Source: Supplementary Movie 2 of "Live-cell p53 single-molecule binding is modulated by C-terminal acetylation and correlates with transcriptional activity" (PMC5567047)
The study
The authors track single molecules of the transcription factor p53 in living human cells, with and without DNA damage, and compare its behaviour on chromatin with the transcription of its target genes.

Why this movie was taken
It is the irradiated example of a pair; Movie 1 shows an undamaged cell. The cells are MCF-7 breast cancer cells stably expressing HaloTag-p53 at low level, filmed 2 h after 10 Gy gamma rays. A sparse subset of HaloTag-p53 is labelled with the fluorescent dye TMR (shown in grey) and imaged by inclined illumination with 5 ms laser flashes. Left: raw data. Middle: maximum projection of the whole movie, blurred with a Gaussian filter, a still image. Right: the raw movie with particles tracked by TrackMate superimposed (purple circles). The text does not say what the yellow outline marks; it is probably the nucleus. 10 frames per second, shown in real time; clock in seconds, 0 to 49.9 s. No scale bar.

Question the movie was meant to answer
How do individual p53 molecules behave in a cell after DNA damage: do they move or stay in place, and for how long?

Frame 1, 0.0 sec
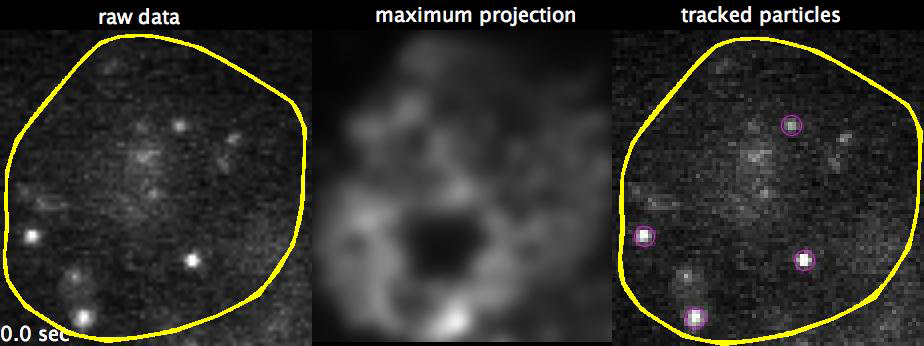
This is probably the nucleus of one MCF-7 cell, where p53 searches chromatin for the response elements of genes such as CDKN1A and MDM2. In unstressed cells MDM2 keeps p53 scarce by marking it for degradation. Double-strand breaks activate ATM and CHK2, which help p53 escape MDM2, and in MCF-7 cells it then accumulates in pulses. Two hours after 10 Gy, this cell is probably in or near its first pulse, although so few molecules carry dye that spot number cannot report total p53.

p53 works as a tetramer that alternates between diffusing and binding DNA. A chromatin-bound molecule stays put during the 5 ms flash and gives a sharp spot, whereas a diffusing one smears its light. Here three compact bright spots and a dimmer one are tracked, so these molecules are probably bound or slow. The fainter, untracked patches and central haze could be moving or out-of-focus p53, or background. The projection, which pools the whole movie, shows p53 visiting much of the nucleus but avoiding one rounded region, probably a nucleolus.

A single frame cannot give residence times. The next frames, 0.1 s apart, will show which molecules stay, though a spot can vanish by unbinding, leaving focus or bleaching.

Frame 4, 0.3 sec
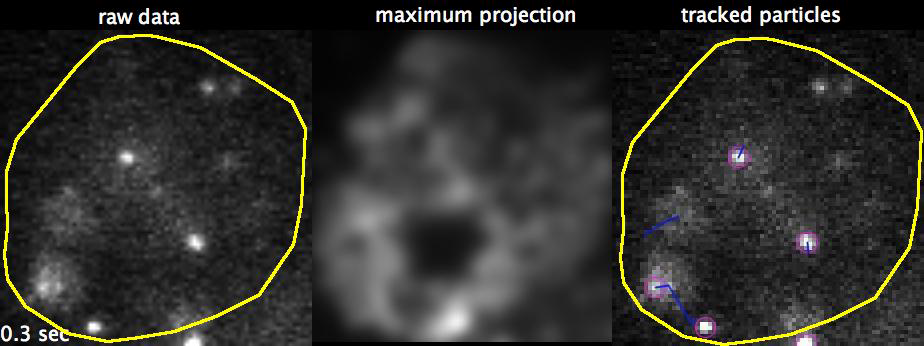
Over these 0.3 s p53 behaves mostly as a mobile searcher: none of the four molecules first tracked clearly holds its place throughout. The one at the left nuclear edge and the one at the bottom stay almost still for 0.1 s, consistent with brief chromatin contact. Their tracks then jump, but fainter light remains near both old positions at 0.2 s, so the tracker may have joined different molecules. The molecule beside the probable nucleolus is missing at 0.1 s, and a spot returns close by at 0.2 s. It could be the same p53 after blinking or moving in depth, or another molecule arriving.

A newly sharp spot in the nuclear centre shifts by about 4% of the nuclear width from 0.2 to 0.3 s. Chromatin is known to move much less than that in 0.1 s, so this p53 is probably slow or hopping, not firmly bound yet. A sharp 5 ms spot shows only momentary slowness; binding needs persistence. Other work finds many p53 contacts lasting from under a second to several seconds, so this interval is too short to show any effect of damage.

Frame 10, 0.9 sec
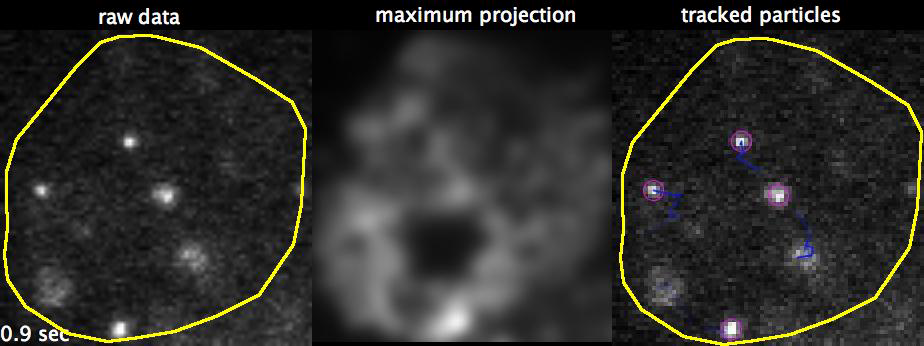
Some p53 molecules now linger for several tenths of a second, so the mostly mobile picture at 0.3 s was partly a product of the short window. The central molecule stays in one small neighbourhood throughout: it steps aside at 0.4 s, returns, drifts, then holds almost still from 0.7 to 0.9 s. This fits chromatin binding, with movement of the chromatin itself or brief release and rebinding nearby.

Beside the probable nucleolus, two p53 molecules are resolved at 0.4 and 0.5 s. One is then lost, while the other apparently lingers until 0.8 s and blurs at 0.9 s, probably by leaving focus or diffusing. The left-hand molecule pauses and hops toward the nuclear edge, as a searcher might, although linked arrivals of different molecules could look similar.

The lower-left glow persists untracked, probably p53 held out of focus, so a lost track need not mean unbinding. A central haze gives way to a sharp spot at 0.9 s, possibly p53 slowing or entering focus.

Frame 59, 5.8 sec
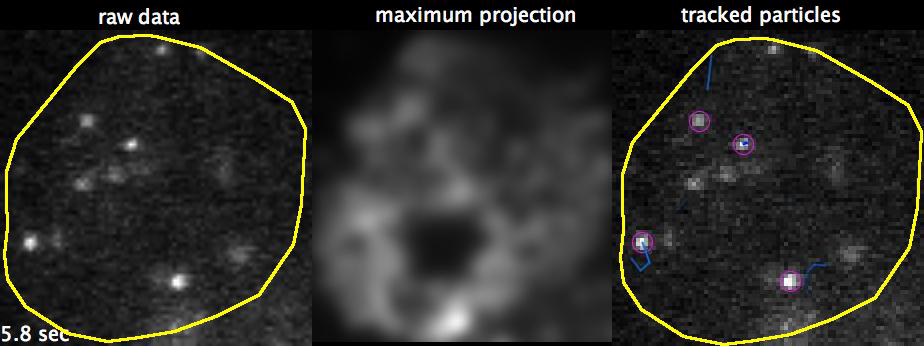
One p53 molecule has now almost certainly settled on chromatin, while most of its neighbours keep searching. The central molecule that came to rest at 0.7 to 0.9 s is present at nearly the same place at every moment to 5.8 s, with its track a tight knot. That gives a dwell of about 5 s so far, a minimum because it is still there. Its earlier drift now looks more like local searching before capture.

Two fainter, blurred signals, mostly untracked, also stay put. One right of the centre has kept its place since the start, and one just below the central molecule lasts until about 3.4 s and then goes abruptly. Both are probably p53 held on chromatin slightly out of focus. Sharp molecules turn over faster: others appear and vanish along the nuclear edge. Long, straight track steps at 5.0 s fit diffusion between brief contacts, or arrivals of different molecules wrongly joined.

Stable binding probably reflects a tetramer on a response element. Damage-induced p53 acetylation could lengthen it, but one molecule cannot show that without the undamaged comparison.

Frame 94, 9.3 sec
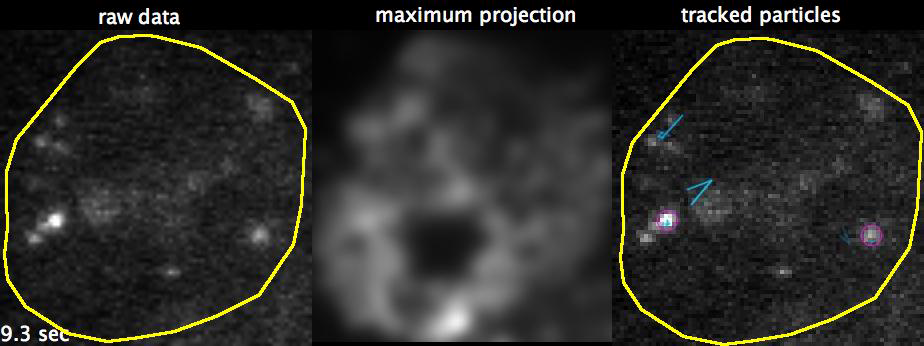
One long-lived chromatin contact ends and another probably begins. The p53 molecule that settled near the nuclear centre holds the same small neighbourhood through 8.5 s, still sharp and bright, then is gone at 8.6 s and has not returned at 9.3 s. Its visible dwell, counted from about 0.7 s, is therefore nearly 8 s. Loss within 0.1 s without prior dimming fits release of p53 from DNA, but one dye bleaching would look the same; if it bleached, the true binding lasted longer.

A new bright molecule arrives near the left edge at 8.8 s and from 8.9 to 9.3 s stays at one place, a candidate for binding. Other neighbours turn over faster. The bright lower molecule is gone from its place by 6.4 s. One at the lower left, sharp at 7.6 s, stays close by but fades at 8.1 s and is lost by 8.7 s. Of the pair at lower right at 8.7 s, one probably remains at 9.3 s. This mix suggests brief, perhaps nonspecific contacts alongside rare stable binding. Broad patches that come and go are probably p53 moving out of focus.

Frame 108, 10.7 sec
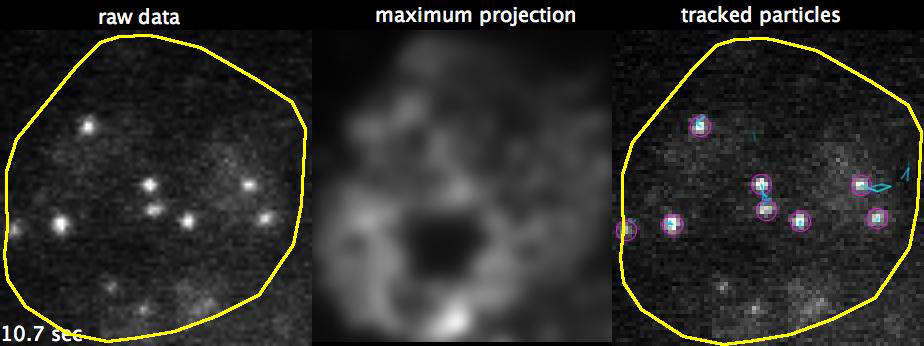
More labelled p53 is now slow and in focus at once, with eight molecules tracked against two at 9.3 s, but only some have stayed long enough to suggest binding. The bright molecule near the left edge keeps its place throughout, giving a minimum dwell of about 1.8 s since 8.9 s that fits chromatin contact. Near the nuclear centre, a broad patch at 9.8 s tightens into a sharp spot by 10.0 s and holds until 10.6 s, as if a mobile p53 slowed onto chromatin or entered focus. At 10.7 s two molecules flank that site, so one has probably arrived or the first has shifted.

On the right, the track hops inward from the nuclear edge between 10.2 and 10.7 s, consistent with searching or with different molecules joined. The lower-right signal persists even when untracked.

The rise is too sudden to reflect damage-driven p53 accumulation, which takes minutes to hours. Chance arrivals among so few labelled molecules, or a slight focal shift, explain it better.

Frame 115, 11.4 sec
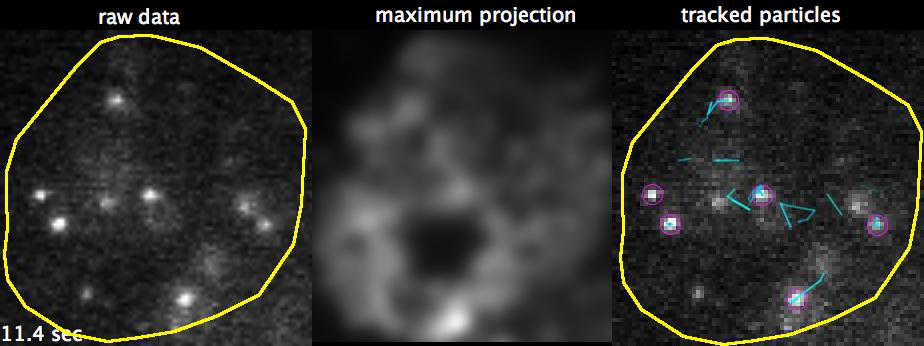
P53 molecules keep turning over quickly around a few anchored ones. The left-edge molecule barely shifts, extending its minimum dwell to about 2.5 s, and one near the right edge holds its site through 11.4 s with only a slight step. Both are probably chromatin-bound.

Others look like searchers. The molecule right of centre pauses near one spot until 10.9 s, then takes long steps and is lost by 11.4 s. The upper molecule hops within a small neighbourhood, about a tenth of the nuclear width across, resembling local rebinding or confinement. Near the centre, p53 wanders and returns close to its 10.7 s position while a second signal separates and dims. This could be local release and rebinding, but close neighbours make identity uncertain. Below, a spot seems to jump between 11.2 and 11.3 s, yet haze remains behind, so two molecules may have been joined.

Tracked molecules reach ten at 11.0 s and fall to six, supporting a chance fluctuation or focal shift over damage-driven accumulation.

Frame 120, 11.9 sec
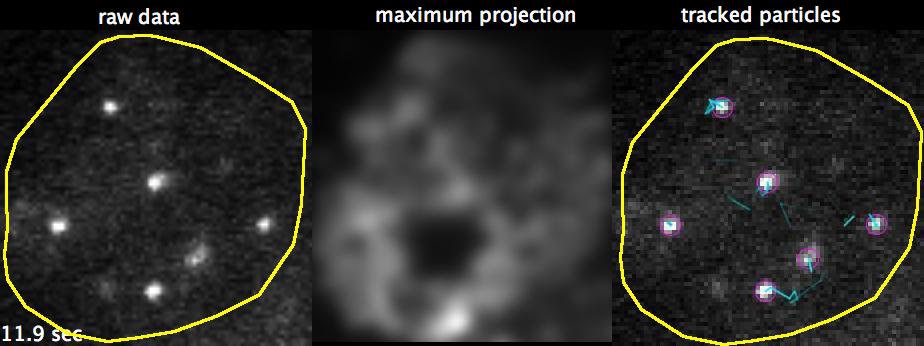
P53 binding and searching continue side by side, and the contrast within one small area is now clearer. The left-edge molecule still sits at its site, for a minimum dwell of about 3 s, and the one at the right edge also holds. Its neighbour does not: it sharpens beside it from a blurred patch, separates, steps inward at 11.8 s and is gone at 11.9 s, as expected of a brief contact or of p53 crossing the focal plane. A spot at the lower nuclear edge lasts a single frame, at 11.6 s.

The central molecule stays sharp while drifting by about 4% of the nuclear width in 0.5 s. Chromatin is known to move less than that in this time, so local searching is more likely than p53 riding on its binding site. A companion below it sharpens at 11.6 s and blurs again, so it probably never bound stably. The lower molecule jumps between 11.7 and 11.8 s and then nearly stops, perhaps rebinding nearby, though a second signal close by at 11.6 s makes its identity uncertain.

The upper molecule keeps hopping within its small neighbourhood, neither settling nor leaving.

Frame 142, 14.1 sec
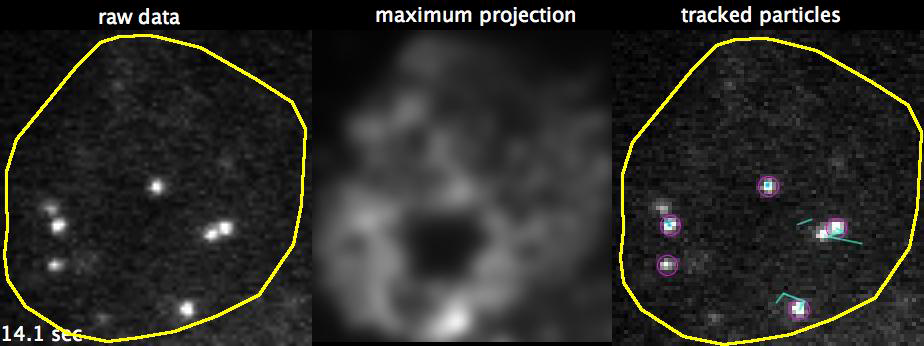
Two p53 molecules now stand out as chromatin-bound while those around them turn over. The left-edge molecule holds its site to 14.1 s, for a minimum dwell of about 5.2 s. The central one makes a last small shift and then stays in a tight knot from about 12.2 s, as expected if local searching has ended in capture.

The other sharp contacts are shorter. The right-edge molecule is lost at 12.0 s and the upper one has left its site by 13.0 s. The lower signal steps toward the nuclear edge and is gone by 13.0 s. A companion beside the left-edge molecule moves around it at 12.1 to 12.7 s, then disappears.

At 13.7 s only the two anchored molecules are tracked, among blurred patches that are probably mobile or out-of-focus p53. The faint one right of centre is still in place, though untracked. By 14.1 s sharp spots have returned at the lower left, lower edge and right. Because the anchored pair stays sharp, this rise and fall probably reflects p53 exchange rather than a whole-nucleus focal shift, although individual bleaching remains possible.

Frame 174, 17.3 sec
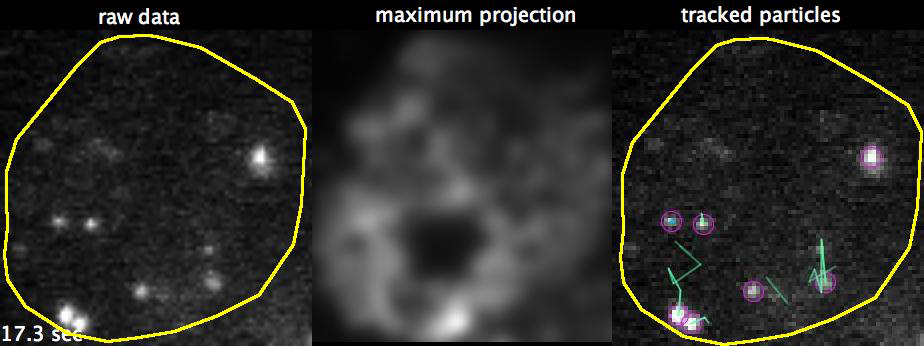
One of the two anchored p53 molecules has now left its site, while the other stays bound. The central molecule keeps its tight knot through 14.6 s, is displaced at 14.7 and 14.8 s, and from 14.9 to 15.7 s holds a place very close to the first. This looks like brief release and rebinding nearby, although another molecule could have replaced it. The spot then blurs from 15.8 s and is gone by 16.1 s, which favours release or movement in depth over sudden bleaching. The track leads off the site at 16.0 s while blurred light remains there, so the tracker probably joined a different molecule.

The faint, blurred p53 right of the centre vanishes after 15.4 s in a single step. It had kept its place since the start, the longest stay so far, probably p53 bound slightly out of focus; release or bleaching could end it.

The left-edge molecule holds its place to 17.3 s, a minimum of about 8.4 s, longer than the first long contact. It dims at the last moment.

The spots that had reappeared at 14.1 s were transient. At 16.2 s only the left-edge molecule is tracked, then new p53 appears beside it, along the lower edge and at the upper right.

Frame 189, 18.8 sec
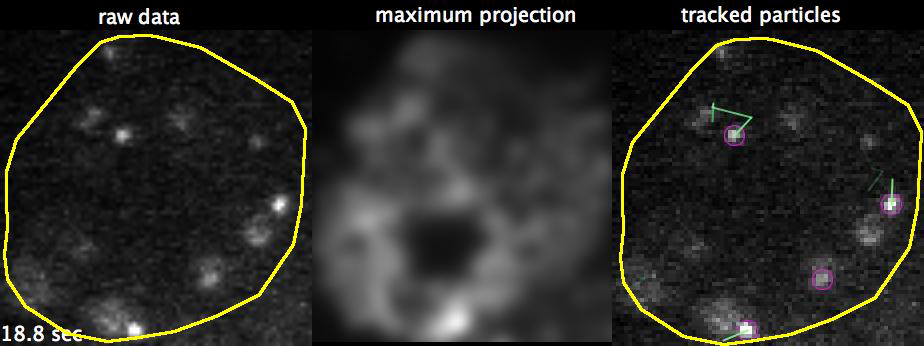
The second long p53 contact has ended, leaving no sharp, clearly long-lived chromatin-bound molecule in this plane. The left-edge molecule, dim at 17.3 s, is gone at 17.4 s and has not returned by 18.8 s, so its visible dwell was about 8.4 s, slightly longer than the first. Release, bleaching or movement in depth could each explain this; its neighbour vanishes within the same 0.1 s.

Other p53 is mostly searching. The bright molecule at the upper right hops around that area and is replaced by haze at 18.3 s. One at the lower-left edge alternates between sharp and hazy near one place from 17.5 to 18.2 s, as p53 lingering close to the focal plane would. Nothing is tracked at 18.3 s. With no anchored sharp molecule as a reference, a small focal shift cannot be excluded. By 18.8 s sharp spots have returned, some after long steps.

At the lower right, a weak signal keeps nearly the same place from 18.1 to 18.8 s, mostly untracked, perhaps p53 bound slightly out of focus or repeatedly revisiting that chromatin.

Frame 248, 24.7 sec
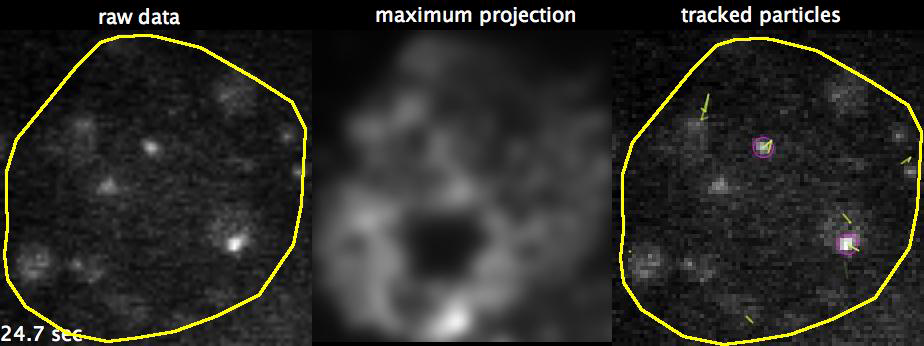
With no stable sharp contact visible in this plane, p53 turns over rapidly and the supply of labelled molecules fluctuates. The bright right-hand molecule has left its site by 19.3 s. p53 lingers along the lower edge to 19.7 s and then moves inward in small steps until 20.4 s, more like slow searching than binding. By 20.8 s the plane holds almost nothing sharp except one spot at the upper-right edge. New spots on the left by 21.1 s show that bleaching alone cannot explain that gap: labelled p53 still enters, probably by diffusing from above or below.

The best binding candidates are faint and mostly untracked. The lower-right signal persists through the gap to 24.7 s, apart from a small shift at about 20.5 s and slow drift, so this p53 has lingered for over 6 s, probably slightly out of focus. A second faint signal appears near the lower edge at about 22.8 s and holds its place.

At the upper-left edge p53 comes and goes: spots at 21.5 to 21.8, 22.7 to 22.9 and 23.5 to 24.0 s are separated by empty moments, so these are repeated visits, not one long contact. Central p53 is sharp beside a smeared neighbour at 22.7 s, then hazy and displaced at 23.7 s, more like searching. The bright lower-right molecule at 24.7 s is at a new site.

A sharp spot outside the outline at 19.8 s could be cytoplasmic p53 or stray dye, so not every tracked spot need be on chromatin.

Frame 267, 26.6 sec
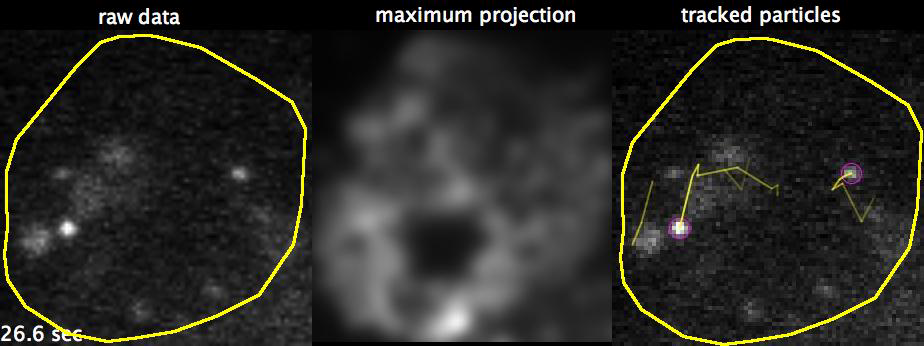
P53 in this plane remains mostly mobile, and no sharp molecule holds one site for the whole 1.9 s. The bright lower-right molecule, whose dwell was unknown at 24.7 s, soon leaves: by 25.0 s only haze remains at its site, with a spot nearer the nuclear edge. Another bright p53 near that site at 25.3 s is gone by 25.6 s.

Central p53 goes from a ragged smear at 25.3 s, probably one or more molecules moving, to sharp spots at 25.6 s. One stays nearby until 26.1 s, a brief contact at most. Its track then takes long steps leftward, but another molecule already sat where it leads, so this could be diffusion or swapped identities.

At lower left, p53 alternates between broad haze and sharp spots, as molecules crossing the focal plane would. The best binding candidate is still the faint, mostly untracked signal near the lower edge. It has lain at nearly the same place since about 22.8 s, close to 4 s by 26.6 s, possibly bound p53 slightly out of focus. The weak lower-right signal also persists, though it is dimmer.

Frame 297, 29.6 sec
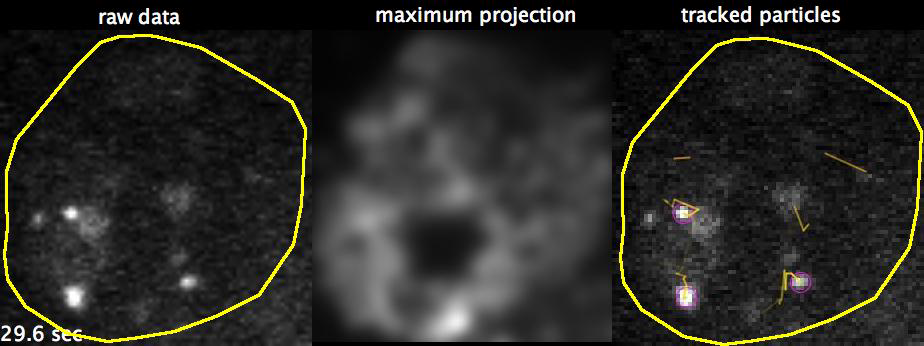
P53 gathers for a moment at the left of the nucleus without clearly settling there. The bright molecule at 26.6 s has a candidate close by at 27.1 s, but by 27.6 s sharp spots crowd nearer the edge, and by 28.1 s they have spread apart. Their looping tracks suggest local searching, perhaps brief release and rebinding, though close neighbours can swap identities. From 28.1 to 29.6 s one of them, if it is the same p53, drifts inward in small steps, more like slowed movement than stable binding.

Near the lower edge, the faint signal is still in place at 29.6 s, about 7 s after it appeared, which strengthens the case for out-of-focus binding. A very bright p53 passes close to it at 28.3 to 28.8 s, then moves inward and leaves it behind. The weak lower-right signal is lost after about 28.4 s, having lingered and drifted there for some 10 s.

The bright flash lies at the projection's brightest patch. A maximum projection keeps peak brightness, so that patch does not show how long p53 stays there.

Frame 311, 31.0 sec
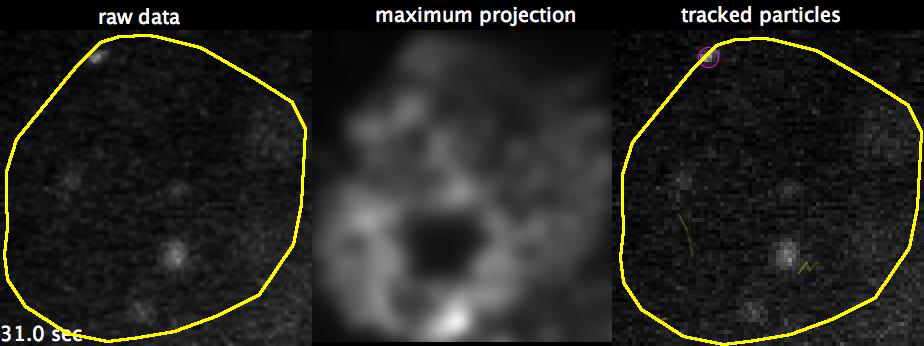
Slow-moving p53 now leaves the focal plane, and the gathering at the left disperses instead of settling. The bright lower-right molecule, probably the one that moved inward from the lower edge, stays sharp but wanders in small steps until 30.5 s. By 30.8 s a broad disc lies near its last position, and at 31.0 s a tighter patch beside it. Movement in depth explains this better than bleaching, so the track probably ended while the p53 was still fluorescent.

At the left, a close pair at 29.8 s has broken up by 30.1 s, and the bright lower-left molecule is gone. A round, sometimes ring-like patch stays in that area from 30.1 to 30.5 s, as slow or held p53 out of focus would. The long track steps beside it may join different molecules.

The faint signal near the lower edge remains near its site at 31.0 s, suggesting out-of-focus binding for about 8 s. The only tracked p53 is a newcomer at the upper edge.

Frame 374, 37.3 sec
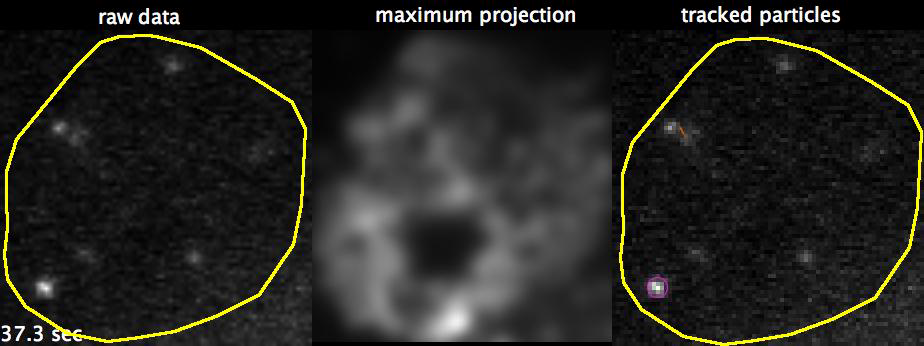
P53 is still mostly exchanging, but some lingers near the upper-left nuclear edge without a break. Faint spots appear there at 34.2 s, and from 34.8 to 36.9 s one spot keeps nearly the same place, about 2 s, beside a companion that is separate at 35.2 s and almost touching at 36.2 s. At 37.0 s the sharp spot lies slightly nearer the edge, by about 3% of the nuclear width, and holds there to 37.3 s. This fits local rebinding or confinement. The companion so close by means that identities may have been swapped or a molecule replaced.

The broad lower-right patch is followed at 31.5 to 32.0 s by bright, sharp p53 close by. This supports movement in depth, although a new arrival is possible; it has gone by 33.1 s. Lower-left p53 is at a different site at 33.1, 34.2 and 37.3 s, which suggests turnover or hopping.

The faint lower-edge signal stays in place until 36.3 s and then disappears in a single step. It lasted about 13.5 s, so out-of-focus binding is more likely than repeated visits; one dye bleaching or one molecule releasing could end it.

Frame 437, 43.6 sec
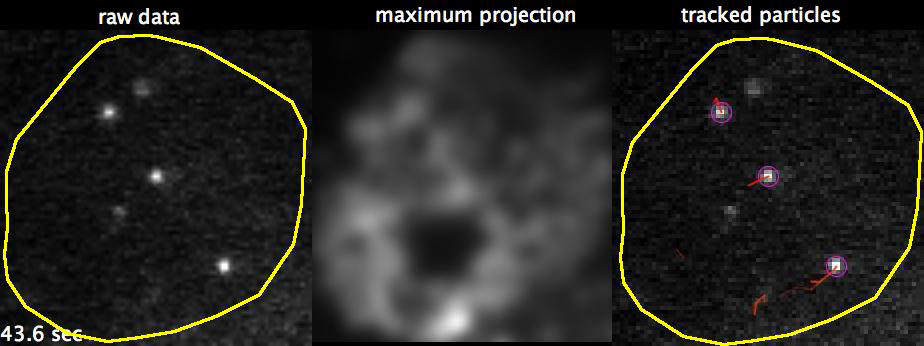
One p53 molecule probably binds for about 4 s near the upper-left nuclear edge. While its hazy neighbour is lost, it stays at almost the same place at every moment from 37.0 to 41.0 s, with only small displacements to 41.4 s, so hidden replacement is unlikely. It is dimmer than the earlier long-lived molecules, perhaps because it lies slightly out of focus. It then fades, leaves a faint spot that drifts toward the edge, and is gone by 43.1 s, more like release or movement in depth than sudden bleaching.

Elsewhere p53 keeps exchanging. A broad patch near the centre shifts and brightens from 38.4 to 39.4 s, then disappears, as mobile or out-of-focus p53 would. Lower-left p53 is displaced at 39.4 s but back near its 38.4 s position at 40.4 s, either by local hopping or by successive visitors.

Two bright molecules dominate the lower edge at 42.6 s. By 43.6 s both sites are empty, and a track leads from near the right-hand one inward to new sharp p53, probably searching unless identities were swapped.

